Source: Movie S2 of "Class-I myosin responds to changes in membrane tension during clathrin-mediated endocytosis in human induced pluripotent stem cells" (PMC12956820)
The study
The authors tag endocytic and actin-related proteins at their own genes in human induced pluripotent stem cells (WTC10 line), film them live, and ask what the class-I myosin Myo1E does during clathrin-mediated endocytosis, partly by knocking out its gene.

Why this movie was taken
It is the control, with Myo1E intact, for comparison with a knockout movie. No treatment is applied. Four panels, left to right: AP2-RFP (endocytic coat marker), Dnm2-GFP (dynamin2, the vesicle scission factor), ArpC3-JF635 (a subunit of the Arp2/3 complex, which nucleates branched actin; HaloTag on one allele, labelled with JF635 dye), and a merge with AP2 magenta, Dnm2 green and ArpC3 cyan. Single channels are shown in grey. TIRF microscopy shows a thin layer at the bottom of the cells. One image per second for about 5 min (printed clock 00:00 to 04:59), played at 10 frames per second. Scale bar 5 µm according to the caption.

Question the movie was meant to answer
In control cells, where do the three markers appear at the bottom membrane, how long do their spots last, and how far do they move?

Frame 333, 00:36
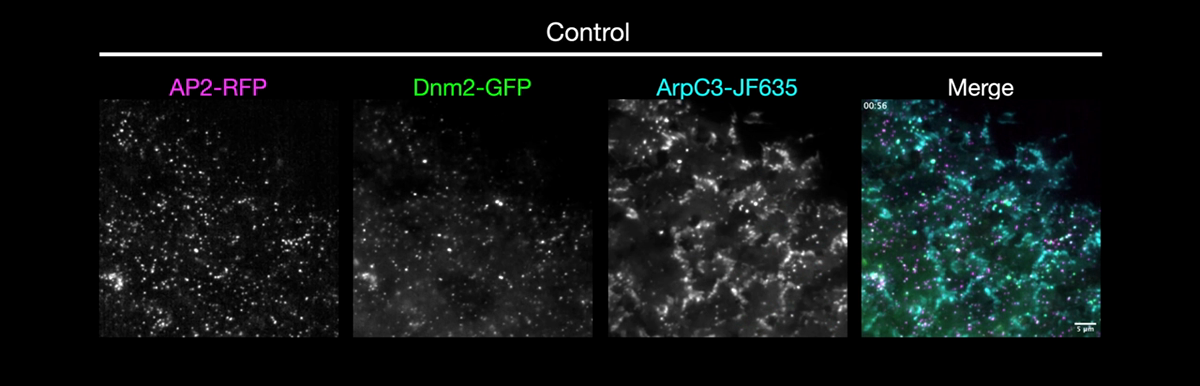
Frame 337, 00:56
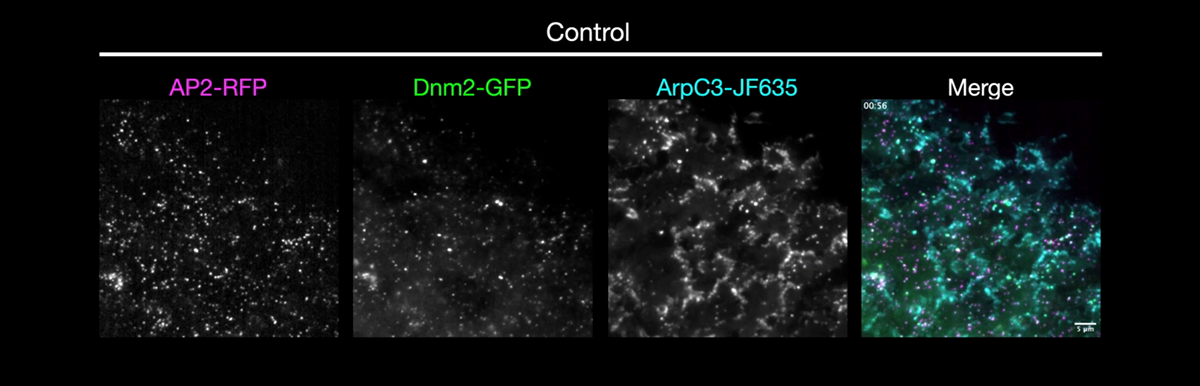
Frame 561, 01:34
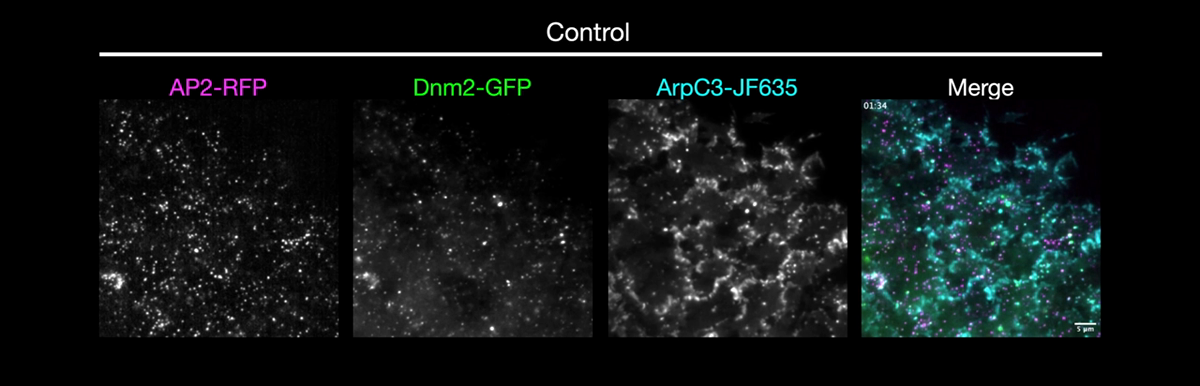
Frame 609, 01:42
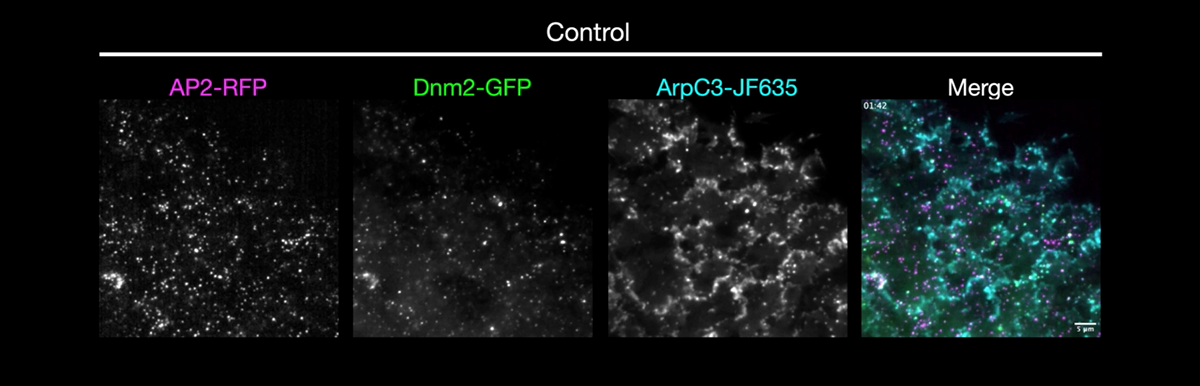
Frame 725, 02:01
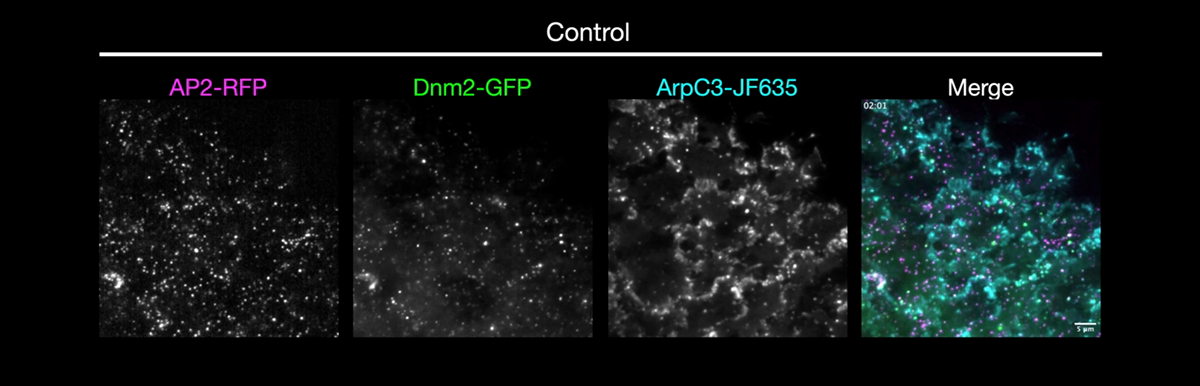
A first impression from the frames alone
A compact branched-actin spot lasts over four minutes with no AP2 or Dnm2. Seen: this ArpC3 punctum strengthens around 00:45 and stays bright and almost immobile to 04:59, while ArpC3 puncta in general lose half their positions in about 30 s. It has no matching AP2 or Dnm2 spot. Smaller ArpC3 partners come and go beside it: one fades by 04:17, and another appears near 04:12 and peaks near 04:30. Known: endocytic actin patches are normally brief and tied to a coat. Inference: this is a separate, stable Arp2/3 structure. Candidates are a podosome-like core, an adhesion-linked actin spot, actin on a docked endosome or a long tubule, or a dye aggregate. The satellites suggest that it may promote nucleation nearby.

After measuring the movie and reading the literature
Long-lived branched-actin spot that later gains dynamin
One bright, nearly motionless dot of Arp2/3 (the branched-actin maker) lasts the whole five-minute movie without a visible AP2 coat, but it is not dynamin-free as first described, because dynamin collects on it in the last minute; what the dot is was not tested.

Most Arp2/3 at the bottom of these stem cells lies in ruffles or in short bursts at coated pits. The first reader picked a round ArpC3 spot that seemed to be neither. What it is cannot be tested here: there is no F-actin, adhesion or endosome marker, no bleaching test and no dye-free control.

The spot is real. It is visible, dim, from the first second, slides about 0.4 um, brightens from 30 to 48 s, then stays clipped at display white almost to the end while moving 0.27 um net. 'Stays bright' is a lower limit, and 00:45 is a brightening, not a birth.

AP2 is missing within display sensitivity: mean contrast about zero against 47 for typical AP2 spots, with only a weak late rise. Dynamin2 is not missing. It is absent at 45-75 s, indistinguishable from background at 80-110 and 200-235 s (87th and 82nd percentile), and clear in the last minute (99th percentile, co-centred within channel registration). That window was chosen after seeing the trace. Dynamin and ArpC3 levels correlate (r = 0.53), which bleed-through could give; but dynamin is absent when ArpC3 is already white and rises at the end as ArpC3 falls.

The neighbours are real but do not show promoted nucleation. They lie 1 and 1.7 um away. The right one carries AP2 and dynamin at its ArpC3 peak, like a pit, though ArpC3 came before clear AP2. The left one loses AP2 and has little dynamin, so it remains unexplained.

The spot is not exceptional in persistence. AP2-poor tracks of at least 120 s number 86 of 143 here, 74 of 98 in S3 (no Myo1E), 76 of 113 in S4 and 96 of 148 in S8; many are ruffle beads. Of these AP2-poor tracks 13, 10, 14 and 14 show intermittent dynamin, but whether it arrives late was not tested. One bright, round, static look-alike is clear in S8.

Best reading, inferred: a persistent non-coated Arp2/3 focus, podosome-like or endosomal. A dye aggregate is disfavoured, not excluded.

The source paper does not report it in what I examined: JF635 tracks were linked to AP2-defined sites, and Fig. 2 plots only CME sites. The nearest opened paper, with the same three tags in iPSCs, describes ArpC3 at lamellipodia and CME sites; dynamin at invadosome actin is established elsewhere. What remains new, Arp2/3 minutes before dynamin at an AP2-free site, rests on one spot.

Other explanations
(1) Dye or protein aggregate, about 0.18. For: round, among the brightest, static, no evident bleaching. Against: smooth brightening (amplitude 53 to 254) and late dynamin. An aggregate settling into the TIRF layer is not excluded.
(2) Long-lived coat or plaque with AP2 below display sensitivity, about 0.08. For: late dynamin and the weak AP2 rise at the same time. Against: AP2 contrast about zero or below until about 180 s.
(3) ArpC3 bleed-through into the Dnm2 panel, about 0.05. For: Dnm2 and ArpC3 levels at the spot correlate (r = 0.53; 10 s differences r = 0.21), and display clipping hides true ArpC3. Against: no Dnm2 at 45-75 s when ArpC3 is already clipped; 36% of 606 bright ArpC3 peaks elsewhere (repeat samples over time, not independent objects) have Dnm2 contrast below 5; at the end ArpC3 falls 3906 to 3033 while Dnm2 rises 24 to 39.
(4) Drift, splice or codec, under 0.05. Panel drift at most about 1.3 px. Codec jumps occur (one in the Dnm2 panel at 282.5 s), but Dnm2 is already raised from 240 s.
(5) Satellites nucleated by the punctum: unsupported, 2 satellites at one spot and no causal test. Right one has AP2 22 and Dnm2 33 at 256-275 s, which fits a coated pit acquiring actin; but its ArpC3 (54) preceded clear AP2 (8) at 200-240 s. Left one gains ArpC3 while AP2 falls 25 to 10 with little Dnm2 (4-7), so it is not shown to be an ordinary pit. Chance neighbours are simplest, not proved.

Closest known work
Nearest opened, PMC9217951 (keyword passages): human iPSCs with the same three tagged proteins; ARPC3 at lamellipodia and a subset of CME sites, plus plaques and splitting sites. Same markers and cell type; no persistent coat-free focus in the passages read.
PMC3857171 (opened by keyword): dynamin2 with actin and cortactin at invadosomes, and dynamin needed for them, in v-Src fibroblasts. Same: dynamin at a non-coat actin focus. Differs: transformed cells, rosettes, expressed dynamin fusion.
Abstracts only: PMC5943408 (Arp2/3 at clathrin- and dynamin-independent CG endocytic sites, about 60 s scale), PMC9274145 and PMC3380866 (branched actin on endosomes), PMC7070051 (podosome-like adhesions and endocytosis).
Left as new: one example of ArpC3 minutes before dynamin2 at an AP2-free site in an iPSC.

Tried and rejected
Bleed-through: disfavoured despite r = 0.53. Codec refresh as cause of the satellites' joint rise: suspected from a check, rejected since both ramp gradually. Drift and misregistration: too small. Uniqueness: rejected by survey. First tracker hopped along ruffles; a check returned nothing; the stricter tracker still includes ruffle beads and favours long tracks, and the AP2/Dnm2 panel offsets in S3 and S4 were approximate, so marker-negative counts there are soft. A claimed pair of look-alikes in S8 is reduced to one: the second has AP2 in 22% of samples and Dnm2 in 29%, above my own AP2-poor limit.

